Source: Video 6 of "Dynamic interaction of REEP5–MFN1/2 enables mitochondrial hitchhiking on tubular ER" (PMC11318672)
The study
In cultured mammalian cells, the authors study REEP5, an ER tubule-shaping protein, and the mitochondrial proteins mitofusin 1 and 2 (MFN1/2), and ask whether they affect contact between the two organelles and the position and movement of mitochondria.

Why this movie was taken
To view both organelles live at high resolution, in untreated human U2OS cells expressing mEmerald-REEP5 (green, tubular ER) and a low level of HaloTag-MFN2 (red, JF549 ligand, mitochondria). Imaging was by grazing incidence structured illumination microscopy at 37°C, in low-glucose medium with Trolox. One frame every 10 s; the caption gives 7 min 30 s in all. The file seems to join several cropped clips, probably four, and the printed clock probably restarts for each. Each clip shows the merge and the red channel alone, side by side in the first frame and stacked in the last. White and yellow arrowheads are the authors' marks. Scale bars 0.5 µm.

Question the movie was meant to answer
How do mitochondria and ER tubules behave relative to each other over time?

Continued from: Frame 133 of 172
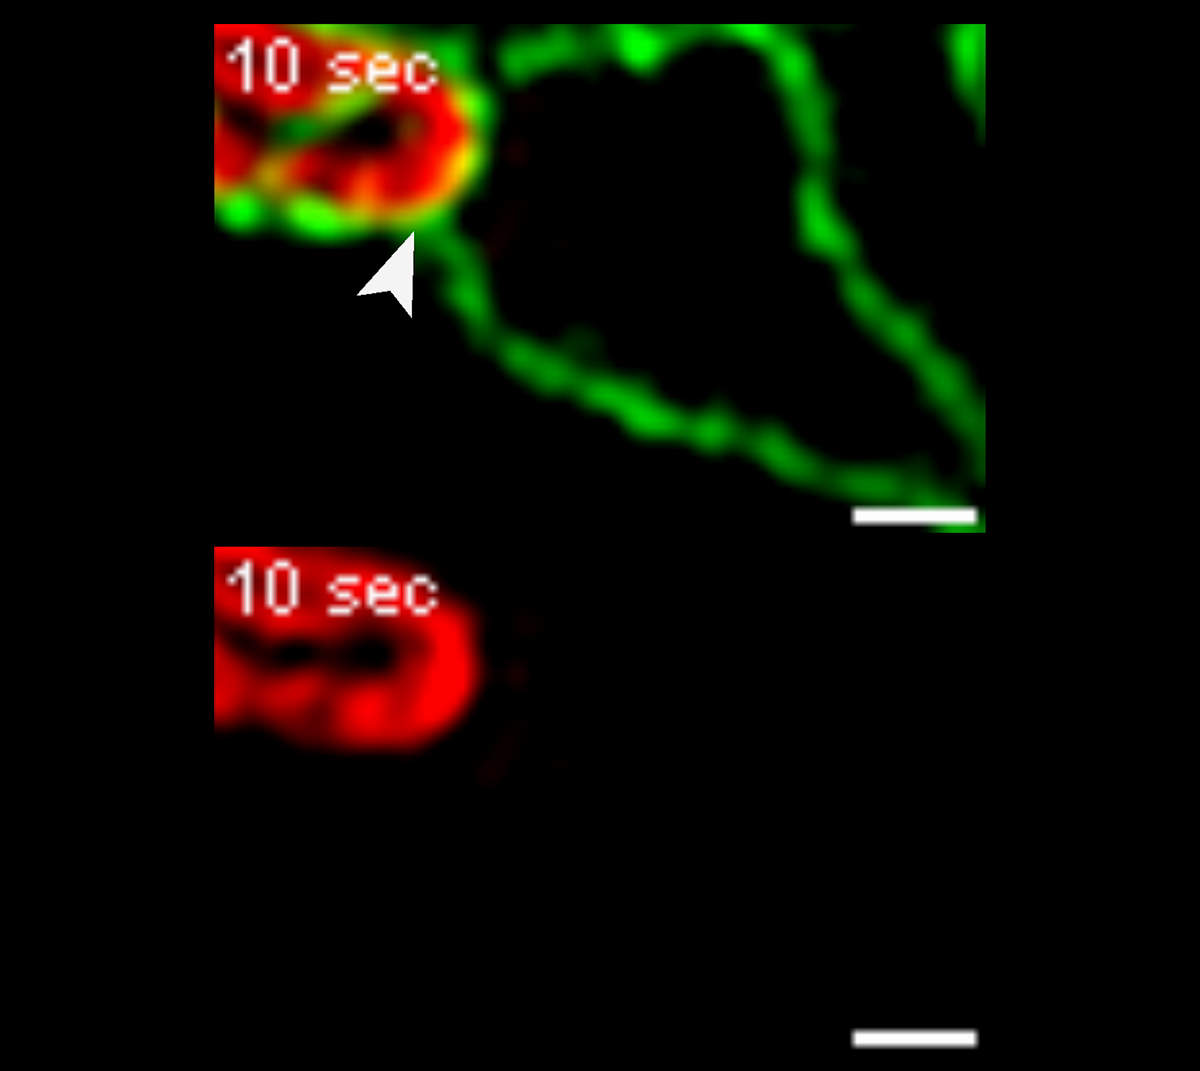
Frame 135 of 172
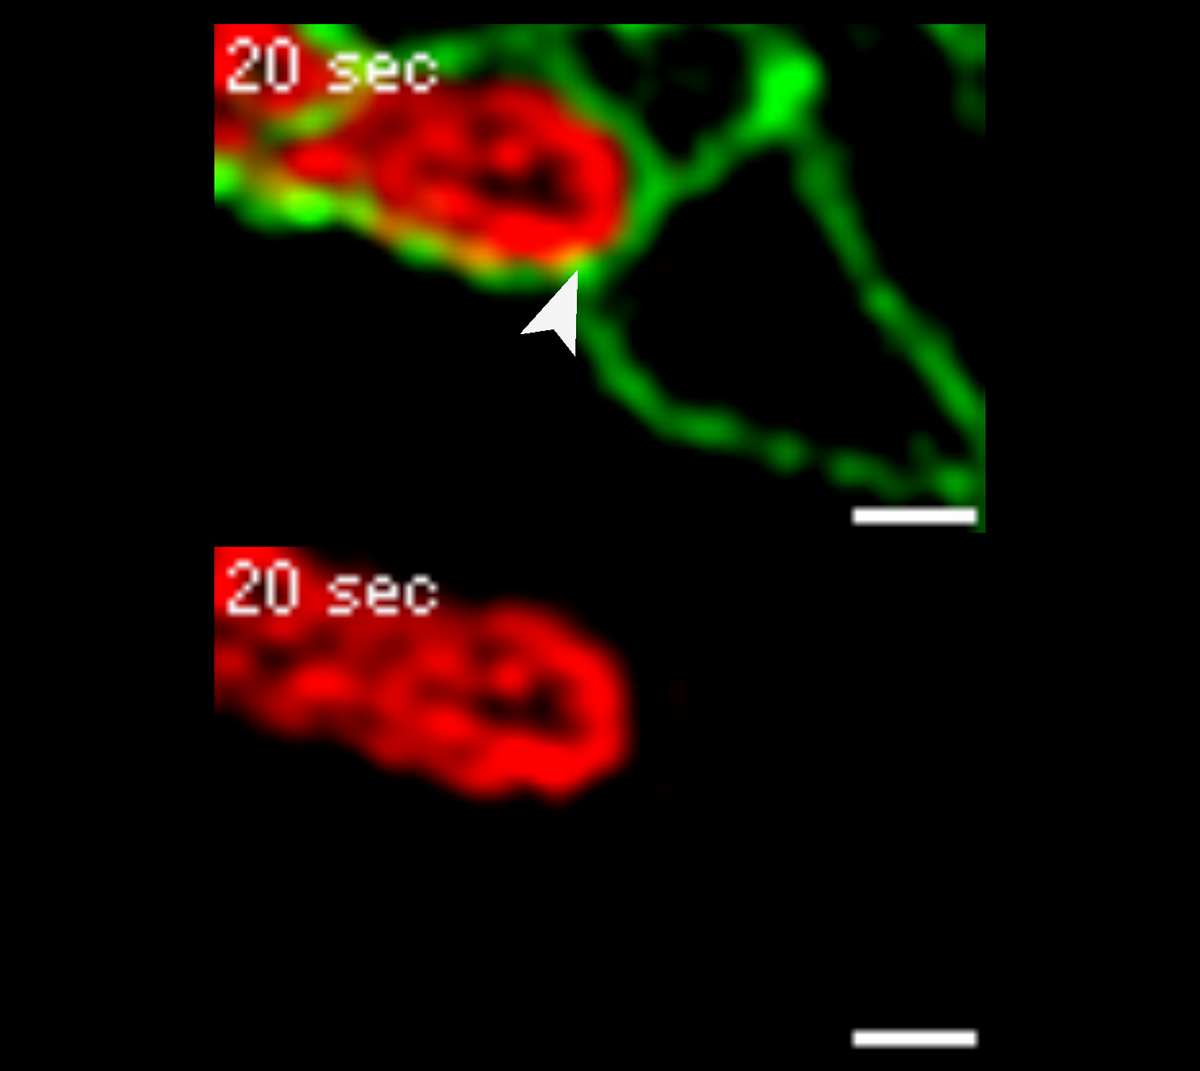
The mitochondrion advances about 0.7 µm along the long ER route in this 10 s interval, roughly 0.07 µm/s, nearly the pace of the interval before, and its ER contact advances with it. The REEP5-labelled tubule still meets the same side of the rounded end. Its free span shortens from about 2.5 to 1.9 µm while its far portion stays nearly in place, and ER now lines the flank behind. The tubule may be zipping onto the mitochondrion, or its attachment may be carried forward. The span curves near the end rather than pulling straight, so strong tension is not evident, and motors on a shared microtubule would fit as well.

ER also still caps the front, and a new-looking branch joins that cap to a bright junction ahead, so the tip now has a second ER link. An ER strand farther back stays near its earlier position as the mitochondrion slides past, so that ER probably lies above or below rather than being trapped in a fold. MFN2 nevertheless shows an inner line as well as the outer rim beside the slot, as two limbs doubled back on each other would.

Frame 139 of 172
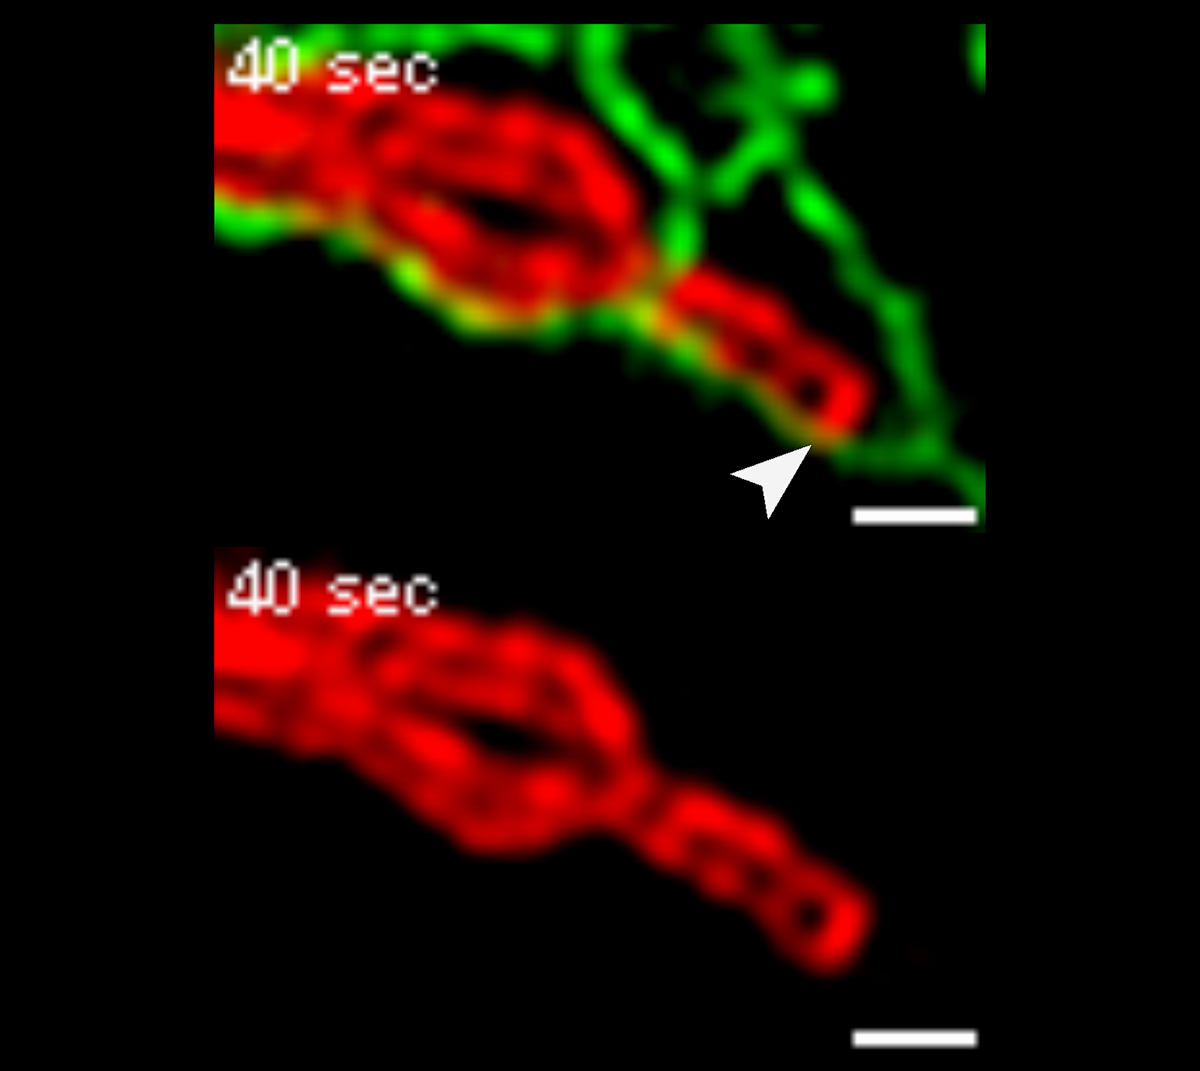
The mitochondrion shoots a thin tubule out along the ER route, then partly withdraws it. By 30 s a MFN2-outlined extension about 0.3 µm wide leaves the front corner where the ER tubule attached and reaches the edge of the view, at least 1.6 µm away. That is at least 0.16 µm/s, the fastest advance so far. The body barely follows, so membrane is drawn out locally. In other work, kinesin-1 pulls such tubules along microtubules and most of them start where ER tubules contact the mitochondrion (PMC7478960), so motor pull and ER contact may act together here.

The REEP5-labelled tubule straightens alongside, separated over much of its length but meeting the extension near its tip, which fits tip coupling or a shared track. By 40 s the tip has recoiled at least 0.5 µm, yet ER still touches it and lies closer along the flank, so the recoil began without loss of tip contact. The extension is now wider, about 0.4 µm, and brighter for MFN2, as expected when stretched membrane relaxes. The former ER cap crosses the neck, where MFN2 stays continuous, so no division is evident.

Doubled MFN2 lines around the body's lengthening slot fit a folded or looped organelle.

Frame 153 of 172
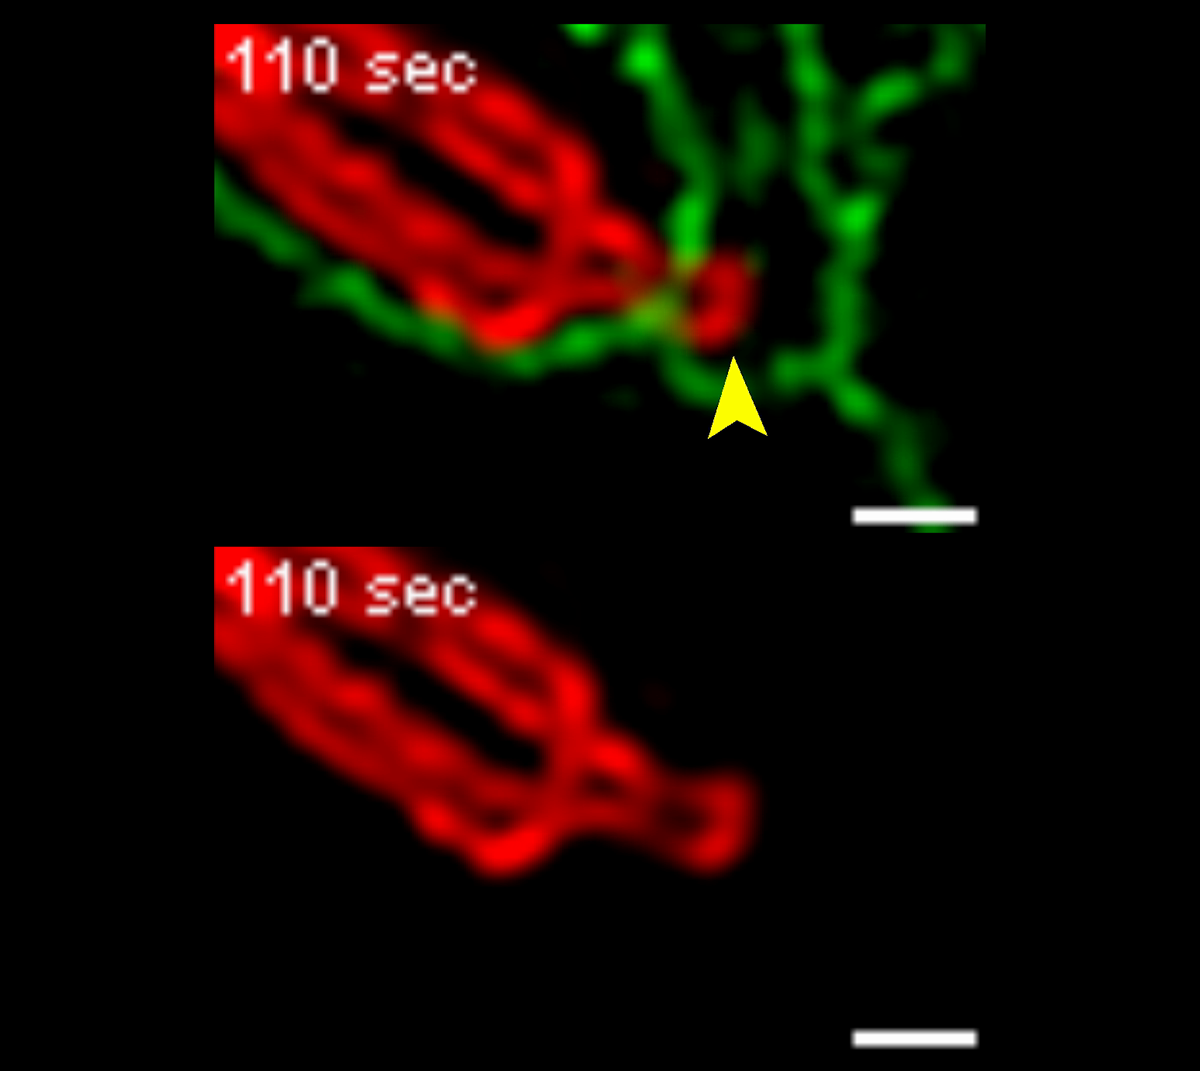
The mitochondrion continues a recoil already under way, loses ER contact at its tip and then stalls, although ER still crosses its neck. The tip recoils about 0.45 µm between 40 and 50 s and roughly 0.15 µm more by 70 s, then makes no lasting advance through 110 s. The REEP5-labelled tubule that ran along the extension does not withdraw with it: from 50 s it bows away, leaving the tip in an ER-free mesh opening. The stall without tip contact resembles that in the third region and suggests that tip contact matters more than neck contact for extension. Contact loss did not start the retraction, however, since the tip was already withdrawing while ER touched it; motor detachment followed by elastic membrane recoil fits that order, with separation from ER as a consequence.

ER stays across the neck for about 70 s. MFN2 there dims to less than half the brightness of the tip's rim by 90–110 s but remains continuous, so this crossing has not led to division. The stub shortens and flares by 110 s, probably as drawn-out membrane relaxes. Behind it, two parallel limbs, each with paired MFN2 outlines, strengthen the folded-loop reading, with the stub leaving the bend.

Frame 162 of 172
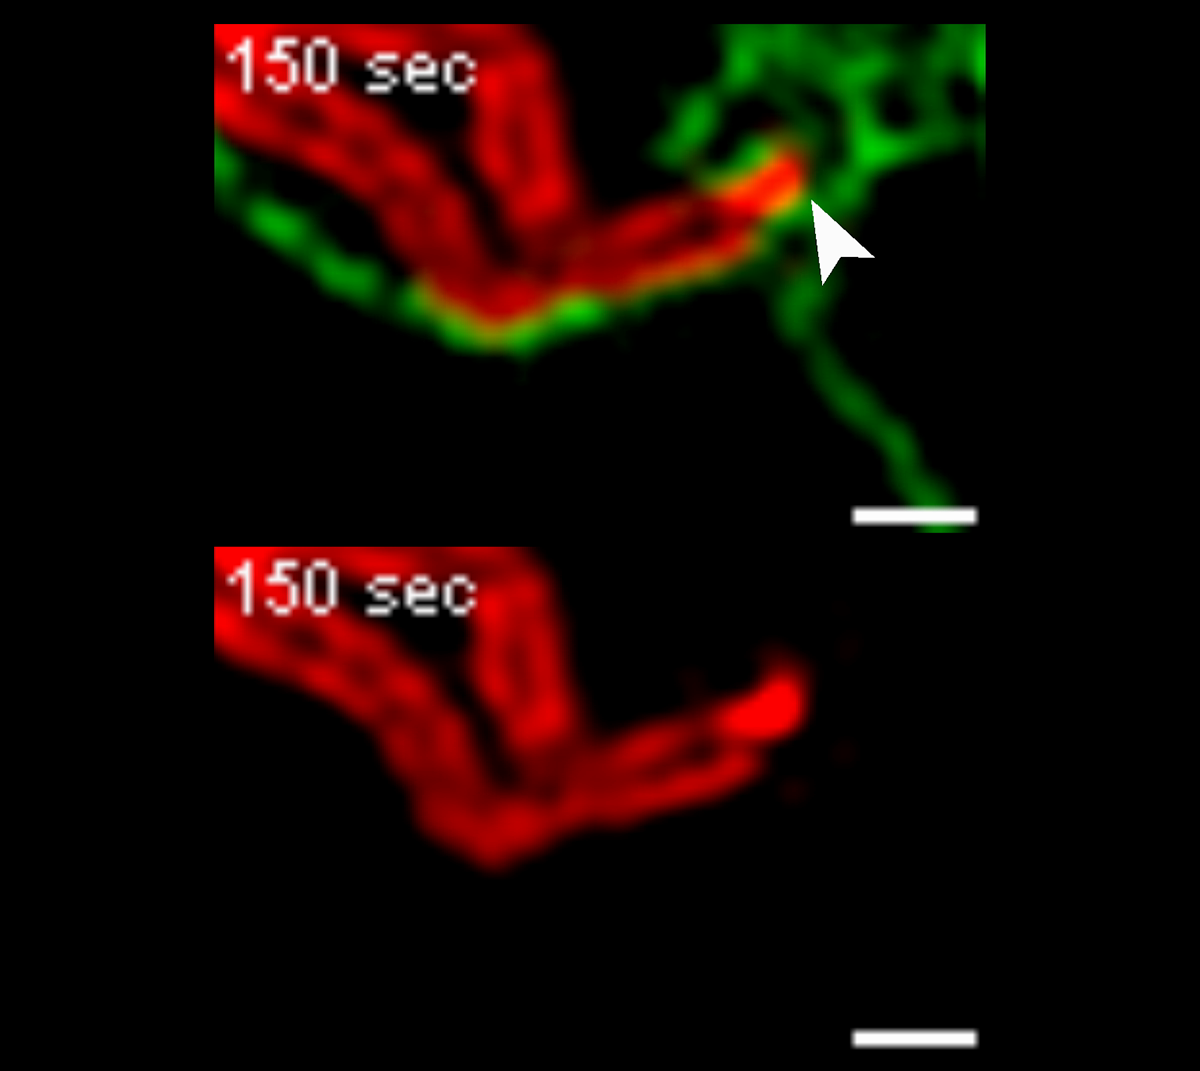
The mitochondrion regains ER contact at its tip and then extends again, which fits ER contact supporting extension. The stub first recoils about 0.4 µm by 120 s, to where ER had crossed its neck, so that ER now caps the tip: the contact returns because the mitochondrion backs into ER, not because ER grows to meet it. Fission of the end is possible, but no MFN2 fragment remains.

The tip then gains about 0.2, 0.2 and 0.35 µm in successive intervals, and REEP5 overlaps it throughout. It reaches an ER junction by 140 s, turns into the denser mesh by 150 s and becomes MFN2-bright there. ER also lines the growing flank while the body's bend stays put, so membrane is being drawn into the stub rather than the whole organelle sliding. This is much slower than the earlier shoot; ER remodelling or slow motor pull could supply the force.

The two limbs splay apart but still meet at the stub's base, so a branched mitochondrion now fits better than a simple folded loop.

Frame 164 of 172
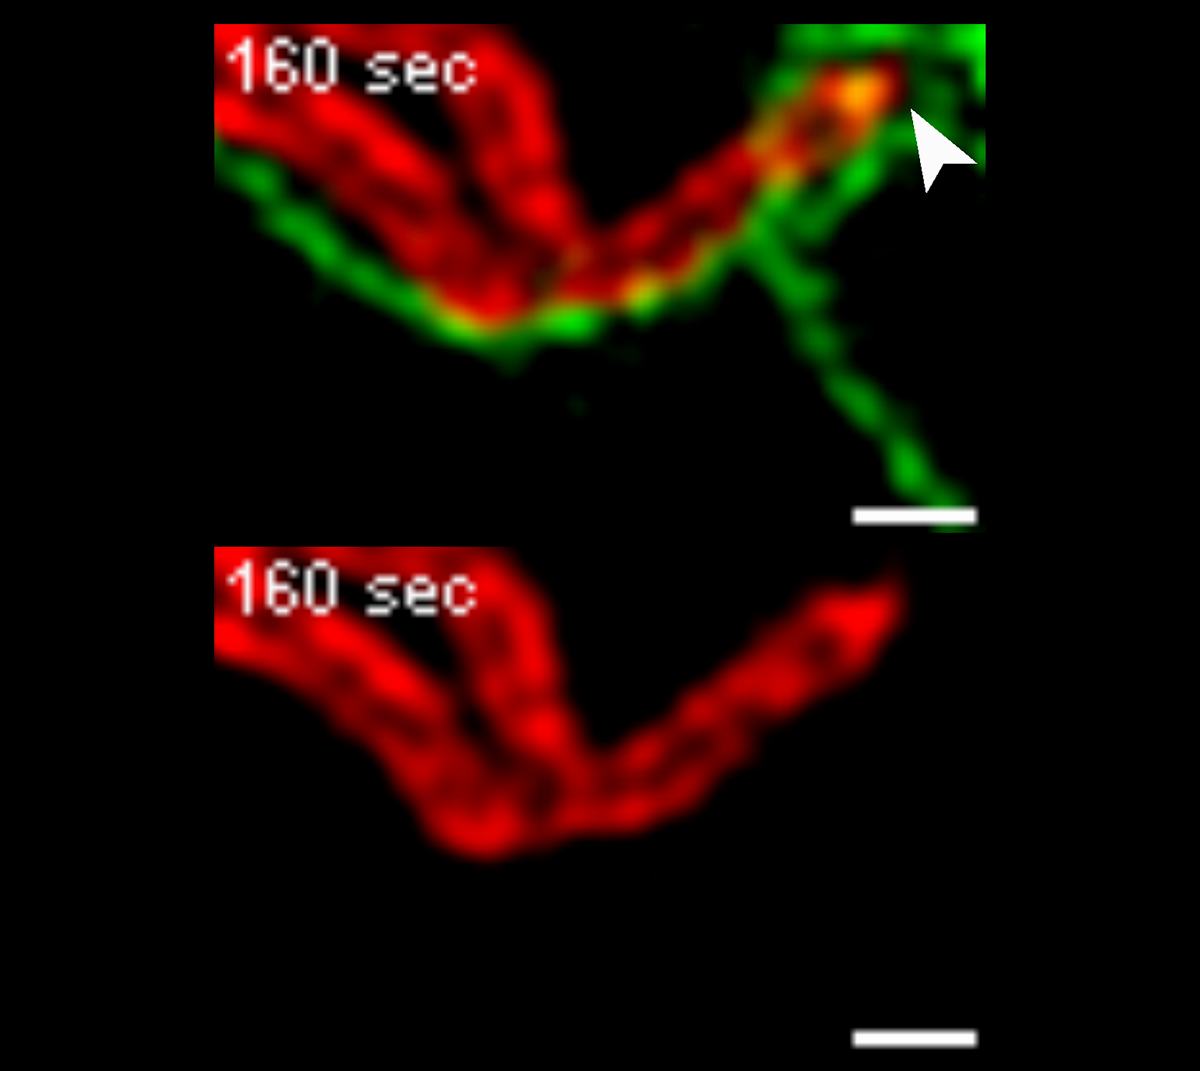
The mitochondrion drives its stub deeper into the dense ER, and the advance speeds up with ER still at its tip. The tip gains about 0.55 µm in 10 s, roughly 0.055 µm/s, more than in any of the preceding three intervals. The bend stays put, so the stub itself lengthens. It also straightens, and its compact MFN2 tip becomes a tapered end with a dim interior just behind, as expected if a pull at the tip draws the membrane out.

REEP5 overlaps MFN2 both near the tip and about 0.5 µm behind it. The nearby mesh edge shifts the same way as the tip, which fits ER and mitochondrion moving together. The long side tubule does not follow: its upper end now joins the ER along the stub's flank, behind the tip. Some ER may therefore travel with the tip while other ER is passed or reconnects. Motors acting on either organelle could supply the force.

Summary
Mitochondria in these U2OS cells advance in bursts, pauses and recoils through a REEP5-shaped ER mesh that keeps remodelling around them. Molecular motors on microtubules probably supply much of the force, although neither is labelled. In the first clip, the tip moves stepwise from 0 to 80 s, then holds by 90 s, with ER close by throughout but overlapping it only weakly during the 20–30 s pause. In the second, a mitochondrial bend crosses an open space from 10 to 90 s, recoils at 40 s, and stays linked to ER by a slack tubule that grows faint at 50–60 s. In the third, the tip runs about 0.8 µm between 10 and 20 s, swings and retracts, then slips back about 0.2 µm and stalls as tip ER becomes sparse at 80–110 s. In the fourth, a body advances 0.7–0.8 µm per 10 s with its ER contact from 0 to 20 s and shoots out a thin tubule by 30 s. That extension starts to recoil by 40 s with ER still at its tip, stalls away from tip ER at 50–110 s, then regrows from 120 to 160 s once ER caps it again.

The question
The mitochondria move in close, persistent association with ER tubules, and the two often move together. The contacts also remodel: some ER travels with the tip, some is passed, and some serves as a route ahead. The movie answers the question partly. It describes the behaviour clearly (frames 49–77 and 130–135), and absence then return of tip contact tracks stalling then extension (frames 139–164), although the recoil itself began before contact was lost. It does not show which organelle pulls, whether both follow one microtubule, or whether REEP5 or MFN2 forms the link. ER coupling and motor pull need not be rivals: in other cells, the mitochondrial motor receptor Miro1 is enriched at ER contacts, where motor-driven tubules mostly start (PMC7478960). Contacts are below resolution, sampling is every 10 s, the clips are selected, and there is no perturbation.

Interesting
1. In the fourth clip, ER crosses a mitochondrial neck for about 70 s (40–110 s) while MFN2 there dims but stays continuous, and by 120 s the stub has recoiled to that site. ER might grip or brace the neck instead of dividing it. The crossing without visible division is clear; a bracing role is a guess. Imaging DRP1 and a matrix marker, with faster 3D sampling, would test it.

2. A thin extension from the fourth mitochondrion becomes a lasting stub, and its base later looks like a branch point. Local pulling may create network branches. I am moderately confident of the branch, since a fold remains possible. Matrix photoactivation would test continuity; kinesin-1 depletion would test the pull.

3. In the second clip, two mitochondria come within about 0.15 µm, bordered by ER, without visible fusion by 90 s. ER may bring partners together while fusion needs a further step. This is speculative: the clip is short. Longer imaging with matrix photoactivation, with and without REEP5, would test it.

